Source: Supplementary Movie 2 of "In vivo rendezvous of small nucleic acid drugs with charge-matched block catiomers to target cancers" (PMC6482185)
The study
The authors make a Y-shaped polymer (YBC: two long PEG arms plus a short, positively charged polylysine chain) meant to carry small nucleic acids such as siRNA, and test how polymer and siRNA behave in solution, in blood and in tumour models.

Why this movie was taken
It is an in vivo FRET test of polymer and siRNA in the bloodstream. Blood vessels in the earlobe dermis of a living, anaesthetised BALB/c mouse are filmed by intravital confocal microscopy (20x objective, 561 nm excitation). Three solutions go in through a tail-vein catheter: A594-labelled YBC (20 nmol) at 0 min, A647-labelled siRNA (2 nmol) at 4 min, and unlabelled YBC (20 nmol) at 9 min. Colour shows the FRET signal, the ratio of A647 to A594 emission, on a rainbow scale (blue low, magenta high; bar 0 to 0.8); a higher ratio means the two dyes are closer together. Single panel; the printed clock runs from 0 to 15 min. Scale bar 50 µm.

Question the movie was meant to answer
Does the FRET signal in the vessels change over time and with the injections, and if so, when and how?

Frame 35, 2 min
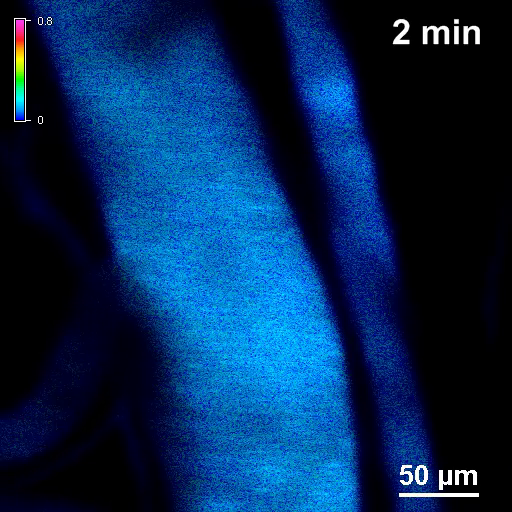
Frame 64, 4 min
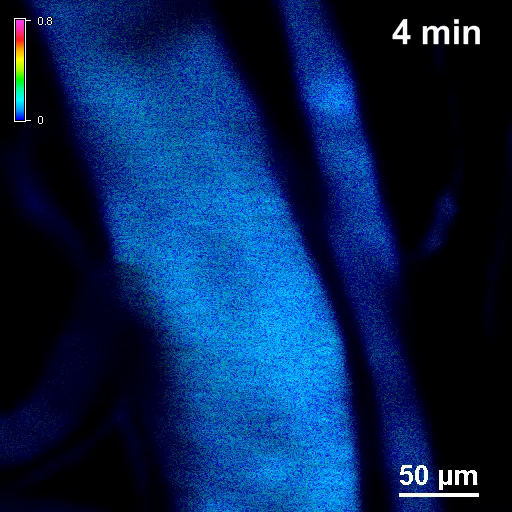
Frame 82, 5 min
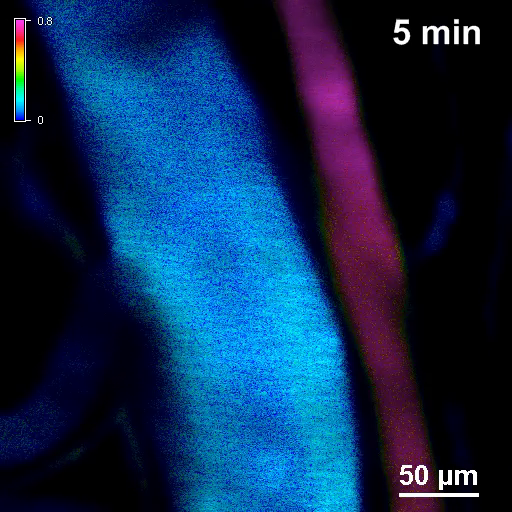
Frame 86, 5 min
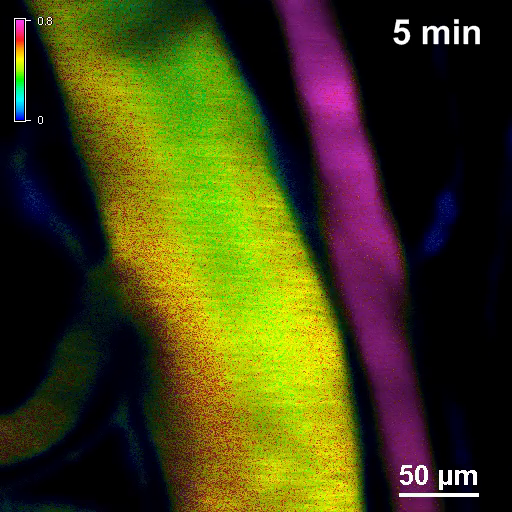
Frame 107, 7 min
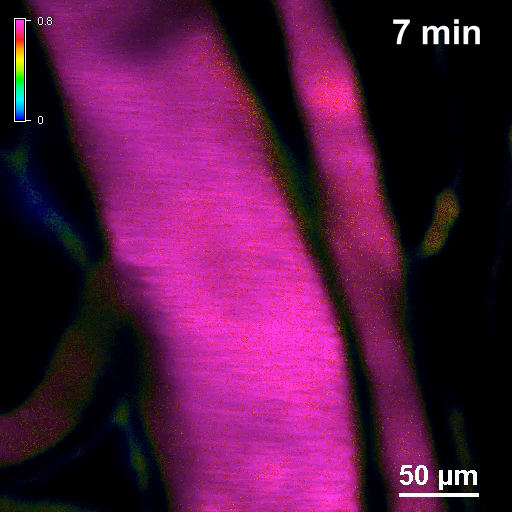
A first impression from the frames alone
Thin vessels gain donor polymer for minutes but hardly take part in siRNA FRET. Seen: these branches light up in the first polymer pass, so blood reaches them. They slowly brighten, yet the upper one stays at about 0.1 or less while the venule exceeds 0.7. A lower branch reaches only a modest ratio. A stagnant vessel should not keep brightening, and a flowing one should adopt the blood ratio. Inference: an immobile pool of A594-YBC without siRNA may be building up there, for example polylysine held by the anionic endothelial glycocalyx, which could compete with siRNA, or polymer taken up by wall cells. Nearly as dim, the side vessel and the short branch still read about 0.6, so dimness alone is not an obvious cause, although background bias is possible.

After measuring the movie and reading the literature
One thin vessel holds polymer without siRNA pairing
Beside a large vein in one mouse ear, labelled carrier polymer builds up over minutes in a sleeve around one thin vessel and shows almost no pairing with the siRNA injected later, while a thin thread inside that same vessel does show some pairing.

The first reader saw thin branches beside the venule gain donor polymer for minutes yet stay blue when the blood turned magenta. The tests that would settle why (raw-channel background subtraction, bleaching, a wall label, neutral PEG, a z-stack) cannot be run on this file. What the pixels show is clear in one of three thin vessels, too dim to judge in the second and absent in the third.

The upper-left branch fills with the first polymer pass, dims, then brightens almost linearly for about four minutes (flank about 16 to 50, R2 0.97) while the venule stays level. After siRNA the venule reads 0.74-0.77 and the head of this branch 0.01-0.02. Dimness matters here: below brightness 15 every region decodes to about zero. But at 40-90, where four other regions read 0.59-0.71, this branch reads 0.01.

The branch is two things. A narrow thread (6.4 um in green) runs off-centre through a sleeve about 20 um wide. The thread changes colour as siRNA arrives and steps down after unlabelled polymer, so blood there does take part, and its low ratio may be mixing with sleeve light.

The simplest biology is a donor-rich pool outside or at the wall, about two thirds of it present before siRNA arrived. Leakage or cell uptake of a cationic 76 kDa polymer would do this, and charge-enhanced permeability and capillary binding are established for cationized proteins (PMC2363402). Competition by glycocalyx is not required, and the sleeve's width argues against a purely luminal coat. This is inference; a slow second vessel or lymphatic is not excluded.

Several measurements cut against this reading. A third of the brightening comes as siRNA arrives, after which growth stops. Green in the flank also rose, perhaps as blur from the thread. Low-ratio pixels on the venule's left margin doubled too, though that box may include part of the branch. At unlabelled polymer the sleeve fell 41%, the record's largest fall, but other low-ratio margins fell 19-26%. Displacement from a reversible wall pool would fit, and so would focus or tissue motion, which is visible later.

The authors measured only the vein; their Fig. 2d already shows the blue branch without comment. None of the three other ear movies carries labelled polymer, so repetition cannot be tested. What remains new is one unexplained low-FRET pool beside one ear capillary.

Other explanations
1. Luminal glycocalyx-held A594-YBC, the reader's idea (0.25, untested). For: cationic polymer; falls within about 45 s of N-YBC as displacement or dilution would. Against: sleeve about 20 um wide and off-centre round a 6 um thread, though blur is unknown; lower-left vessel lacks it; slow growth against fast fall; smaller falls elsewhere.

2. Separate slow vessel, lymphatic or out-of-plane segment (0.2). For: the first-pass profile was already 13.5 um wide and centred where the sleeve later is. Against: nearly linear growth with flat blood.

3. Focus or tissue motion making much of the time course (0.15 for the growth, 0.5 for the N-YBC fall). For: venule-margin pixels also rose and fell; opposite-sign changes on left and right edges; later drift. Against: frames 20-79 rise is smooth, and edges and the new loop had changed little by frames 165-175.

4. Dim-pixel bias (0.1 for the upper sleeve; 0.6 as contributor in the lower branch). Against for the upper sleeve: matched-brightness control.

5. Autofluorescence: unlikely; zero before dye (a check series and a check plot).

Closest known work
Nearest opened: PMC2363402. Cationized BSA and IgG are more than two-fold more permeable in tumour microvessels by intravital fluorescence; it cites charge dependence in normal tissues and rapid binding and endocytosis of cationized albumin by brain capillaries. Same: cationic macromolecules leave or adhere to microvessel walls faster. Differs: tumour, proteins, no FRET partner. Left as new: a possible low-FRET polymer pool beside one normal ear capillary, cause untested.

PMC6482185 (source, opened): same image in Fig. 2d-e, not discussed.

PMC12444974 (opened): K-PEG-coated DNA nanosheets give signal outside zebrafish vessels; coated DNA, embryos, hours.

PMC8519541, PMC5460023, PMC4368817: seen in search only, not opened.

A recalled report of two-armed PEG-oligolysine coating liver sinusoids was not found: a lead only.

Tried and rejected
Thin vessels as a class not taking part: rejected; a thread in the upper branch responds and the lower-left vessel largely follows the blood. Pure dimness bias for the upper sleeve: rejected at matched brightness. Global lateral drift: 0.5 px or less, but local and axial drift remain. My own earlier statement that about all sleeve growth precedes siRNA: withdrawn, about two thirds does. Exact lumen ratio by unmixing: not given, V is uncalibrated and video chroma compressed. N-YBC fall as specific to the sleeve: rejected, only largest there.

